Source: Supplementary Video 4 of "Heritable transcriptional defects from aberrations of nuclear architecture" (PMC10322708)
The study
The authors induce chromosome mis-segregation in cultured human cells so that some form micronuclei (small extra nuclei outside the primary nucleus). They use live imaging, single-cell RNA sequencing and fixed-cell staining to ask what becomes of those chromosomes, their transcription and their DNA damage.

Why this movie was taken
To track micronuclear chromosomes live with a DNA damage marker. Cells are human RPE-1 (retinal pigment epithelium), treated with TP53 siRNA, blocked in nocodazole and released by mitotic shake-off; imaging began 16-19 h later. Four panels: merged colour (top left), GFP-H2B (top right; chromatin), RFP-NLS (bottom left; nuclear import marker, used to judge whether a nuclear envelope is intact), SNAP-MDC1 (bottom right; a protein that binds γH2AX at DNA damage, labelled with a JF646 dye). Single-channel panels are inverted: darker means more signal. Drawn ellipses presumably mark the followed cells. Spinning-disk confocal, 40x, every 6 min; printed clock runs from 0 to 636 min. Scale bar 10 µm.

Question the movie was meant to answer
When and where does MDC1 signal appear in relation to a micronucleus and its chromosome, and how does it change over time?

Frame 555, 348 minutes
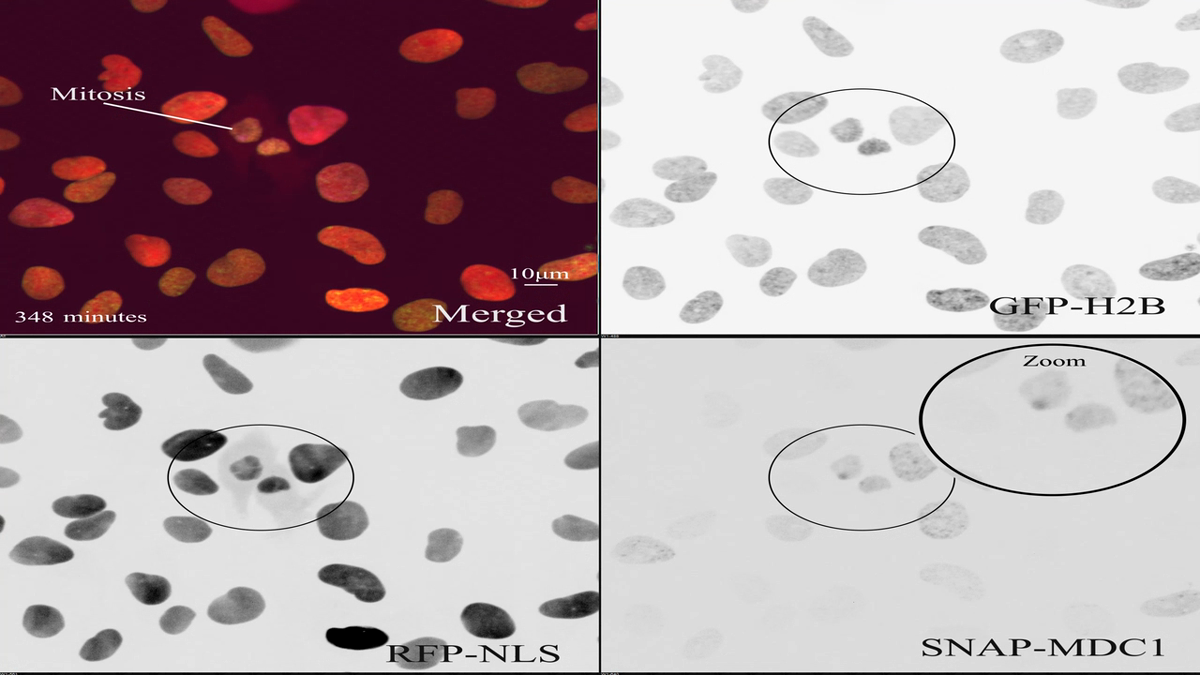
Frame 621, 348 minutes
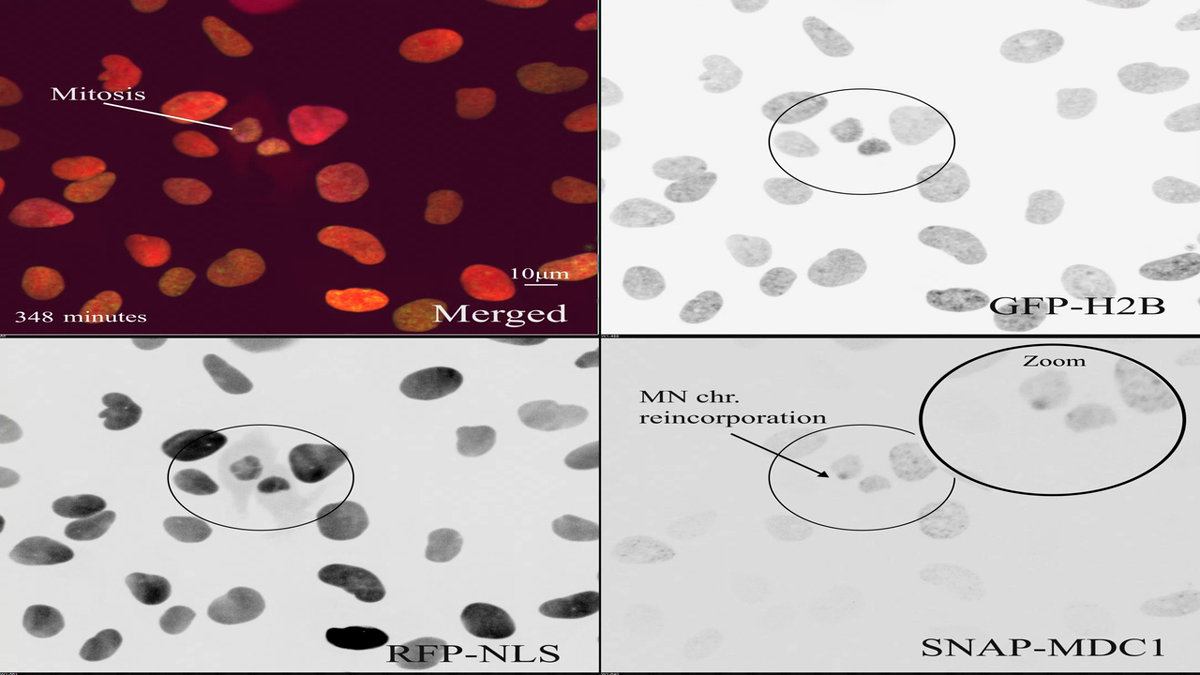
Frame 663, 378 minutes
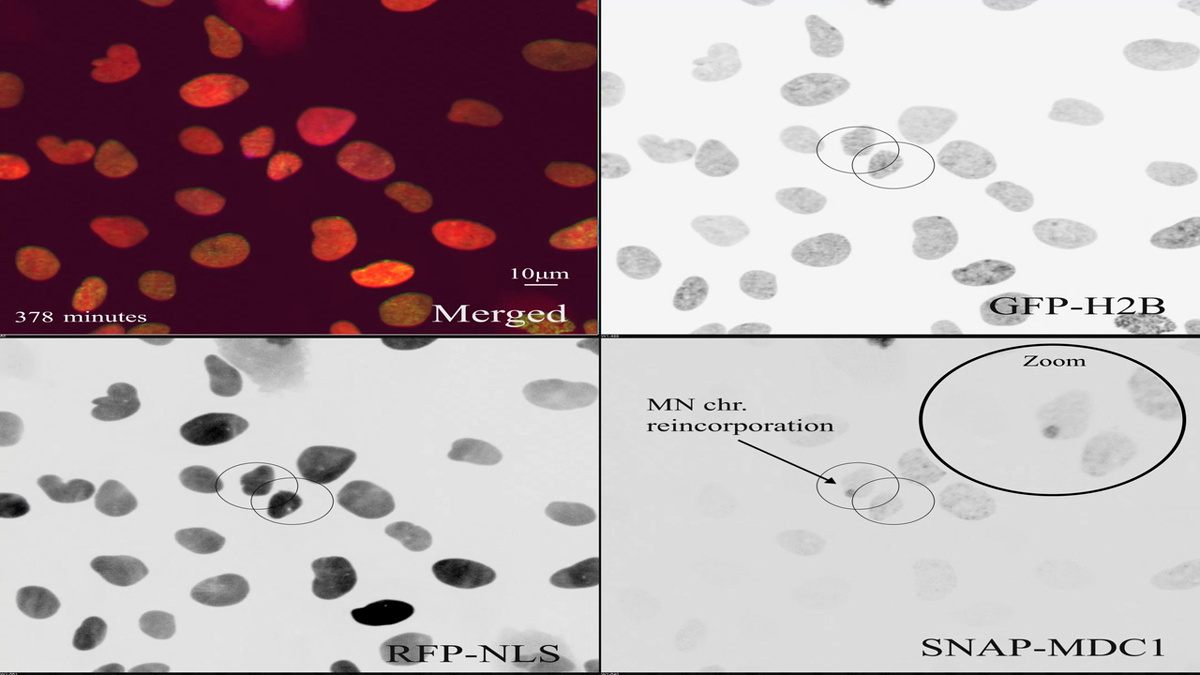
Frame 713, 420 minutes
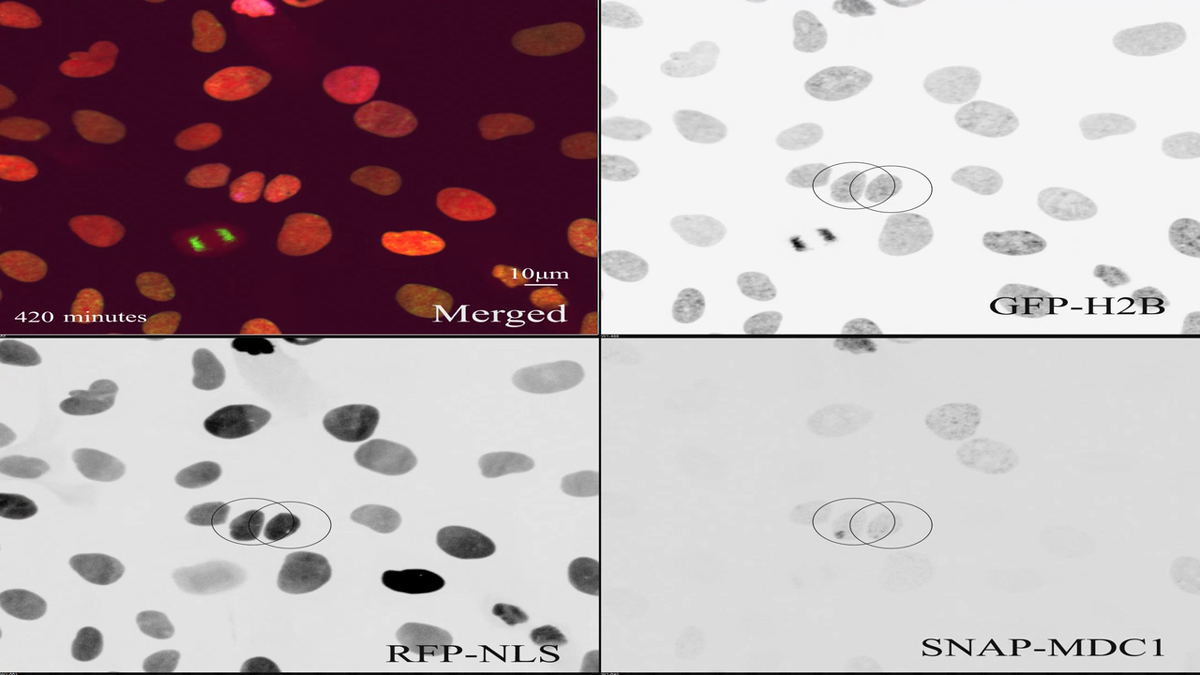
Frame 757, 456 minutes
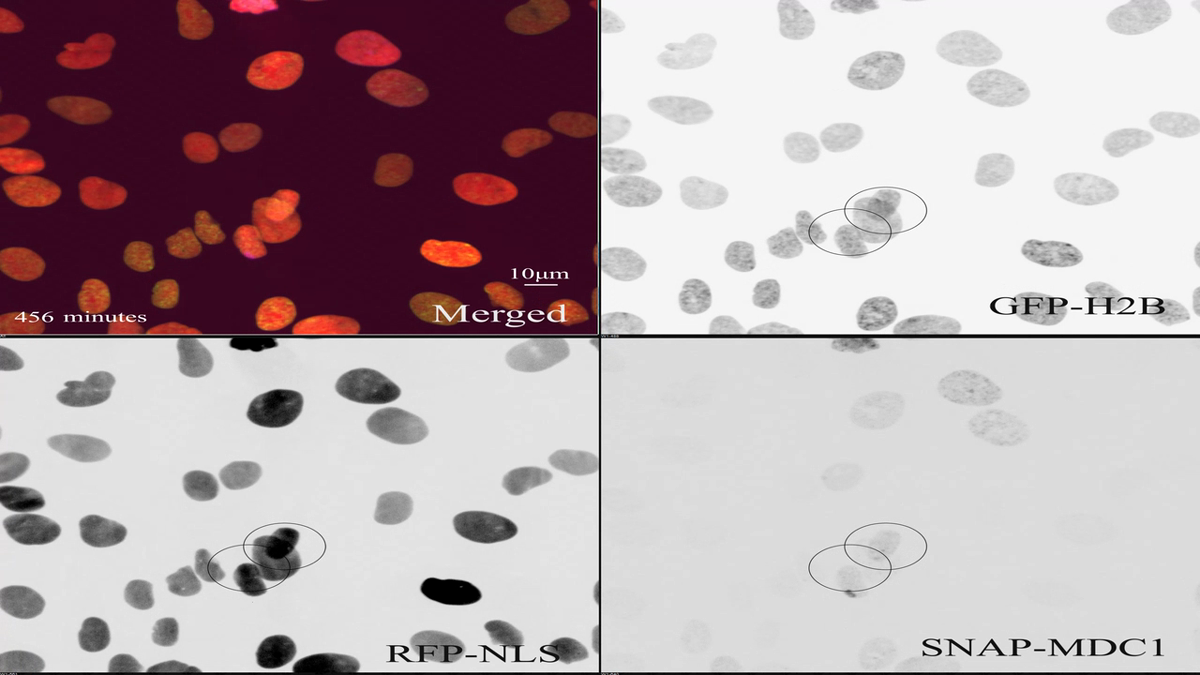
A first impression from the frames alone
A compact MDC1 body persists in one G1 nucleus for almost five hours without clearing or dispersing. Seen: from clock 348 to 636 min, MDC1 stays in one compact peripheral spot while the nucleus keeps RFP-NLS, reshapes and migrates. It weakens only slightly late on and looks slightly irregular at about 546 min. Known: MDC1 binds γH2AX, and many ordinary break foci shrink over hours. Inference: the spot may be a whole reincorporated chromosome territory held in a lasting γH2AX/MDC1 chromatin state rather than one slow break. Such a body could outlive repair and keep the chromosome abnormally expressed, a memory of time spent in a micronucleus. The movie does not measure repair or transcription.

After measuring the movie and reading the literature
A damaged chromosome stays marked for five hours
After a micronuclear chromosome rejoins a daughter nucleus, a DNA-damage protein stays in one patch at the nuclear edge until the movie ends almost five hours later; the source paper already names and times these long-lived patches as "MN bodies".

When a cell with a ruptured micronucleus divides, the damaged chromosome can be swept into one daughter nucleus. The first reader saw the damage-binding protein MDC1 stay there in one peripheral spot for almost five hours. That is correct for this one cell: the body stands above the rest of its nucleus in 48 of 48 time points from 348 to 630 min and is still visible at 636 min. Held frames do not explain it.

Some things cannot be tested here. The movie has no chromosome paint, no transcription or repair readout and no inhibitor, so what the body contains, and whether its signal outlives repair, are not measured.

The description needs correcting. The body brightens modestly before it weakens; the rise is 15-50% depending on the measure, and dilution or bleaching may contribute to the later fall. It becomes notched and two-lobed well before 546 min, although the movie is stretched sideways, so part of the apparent lengthening may be rotation. One control first went against the claim (25 of 48); it was contaminated by the drawn rings, and the line-free version gave 48 of 48.

In Video 5 a body is found in 91 of 93 images over about 4 h, the two misses lying under a text label, but it dims more clearly there. Video 6 ends too soon to test persistence. So persistence is seen in two of the three MDC1 movies, one body in each.

The best explanation is the authors' own: an MN body, the reincorporated micronuclear chromosome held as a damaged domain. They report it for this movie (legend), show matching stills, plot lifetimes and give a mean above 21 h. All but four bodies lasted to the end of imaging, so clearing does occur. They also show a reporter chromosome inside a gamma-H2AX body, and lower RNA polymerase II Ser5P and H3K27ac. Damage and silencing go together but not perfectly: 4 of 32 recovered chromosomes were damaged and 1 of 17 silenced ones was not. That is correlation; lingering signalling is not separated from unrepaired breaks. The authors themselves compare MN bodies with 53BP1 bodies, and a companion paper describes similar one-daughter clusters.

The finding is real and already published from this very movie. What remains, the shape and brightness of one body in a compressed video, is a minor detail.

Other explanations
1. An ordinary slow lesion or 53BP1-type body unrelated to the micronucleus: 0.03. For: 10% of MN-body cells came from non-micronucleated mothers, and the paper itself notes 'notable similarities' with 53BP1 bodies. Against: followed from the marked mitotic chromosome; far brighter than the sister's foci; same sequence in Video 5.
2. SNAP-MDC1 aggregate: 0.02. Against: endogenous MDC1, gamma-H2AX and 53BP1 mark such bodies in fixed cells. Not excluded for this cell.
3. A new micronucleus or bleb pressed on the nucleus: 0.02. Against: no dark gap in H2B or RFP-NLS montages. Projection could hide one.
4. False persistence from held frames: rejected.

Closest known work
PMC10322708 (source; opened): the same cell and phenomenon, larger sample, most proposed tests done. PMC10307639 (opened): pulverised micronuclear fragments cluster via CIP2A-TOPBP1, go mostly to one daughter and form damaged interphase clusters 'that resembled subnuclear territories termed micronuclei bodies'; differs in using Y-chromosome labelling and focusing on mitosis. PMC10322720 (opened): lasting accessibility changes after reincorporation; no MDC1 body followed live. PMC5751214 (abstract only): G1 53BP1 bodies from mother-cell damage. PMC6051344 (abstract only): fate of micronuclear chromatids. Left as new: only a single-cell description of body shape and brightness over time.

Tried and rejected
Automatic tracking lost the body to arrows and rings. A first within-nucleus control gave only 25 of 48; its control pixels had 99th percentiles near 80-128 in a nucleus with median 9-23, because thin ring edges were left in. Removing thin lines in body and control alike gave 48 of 48. A bystander-nucleus comparison in a check has maxima up to 171 from text and the very bright top cell, so it is not used. Video 5 tracking jumped to text or neighbours; a check used seeds read from a check. Nucleus masks are unreliable at about 444-500 min (touching nuclei) and in a check. Early sister foci values are contaminated.

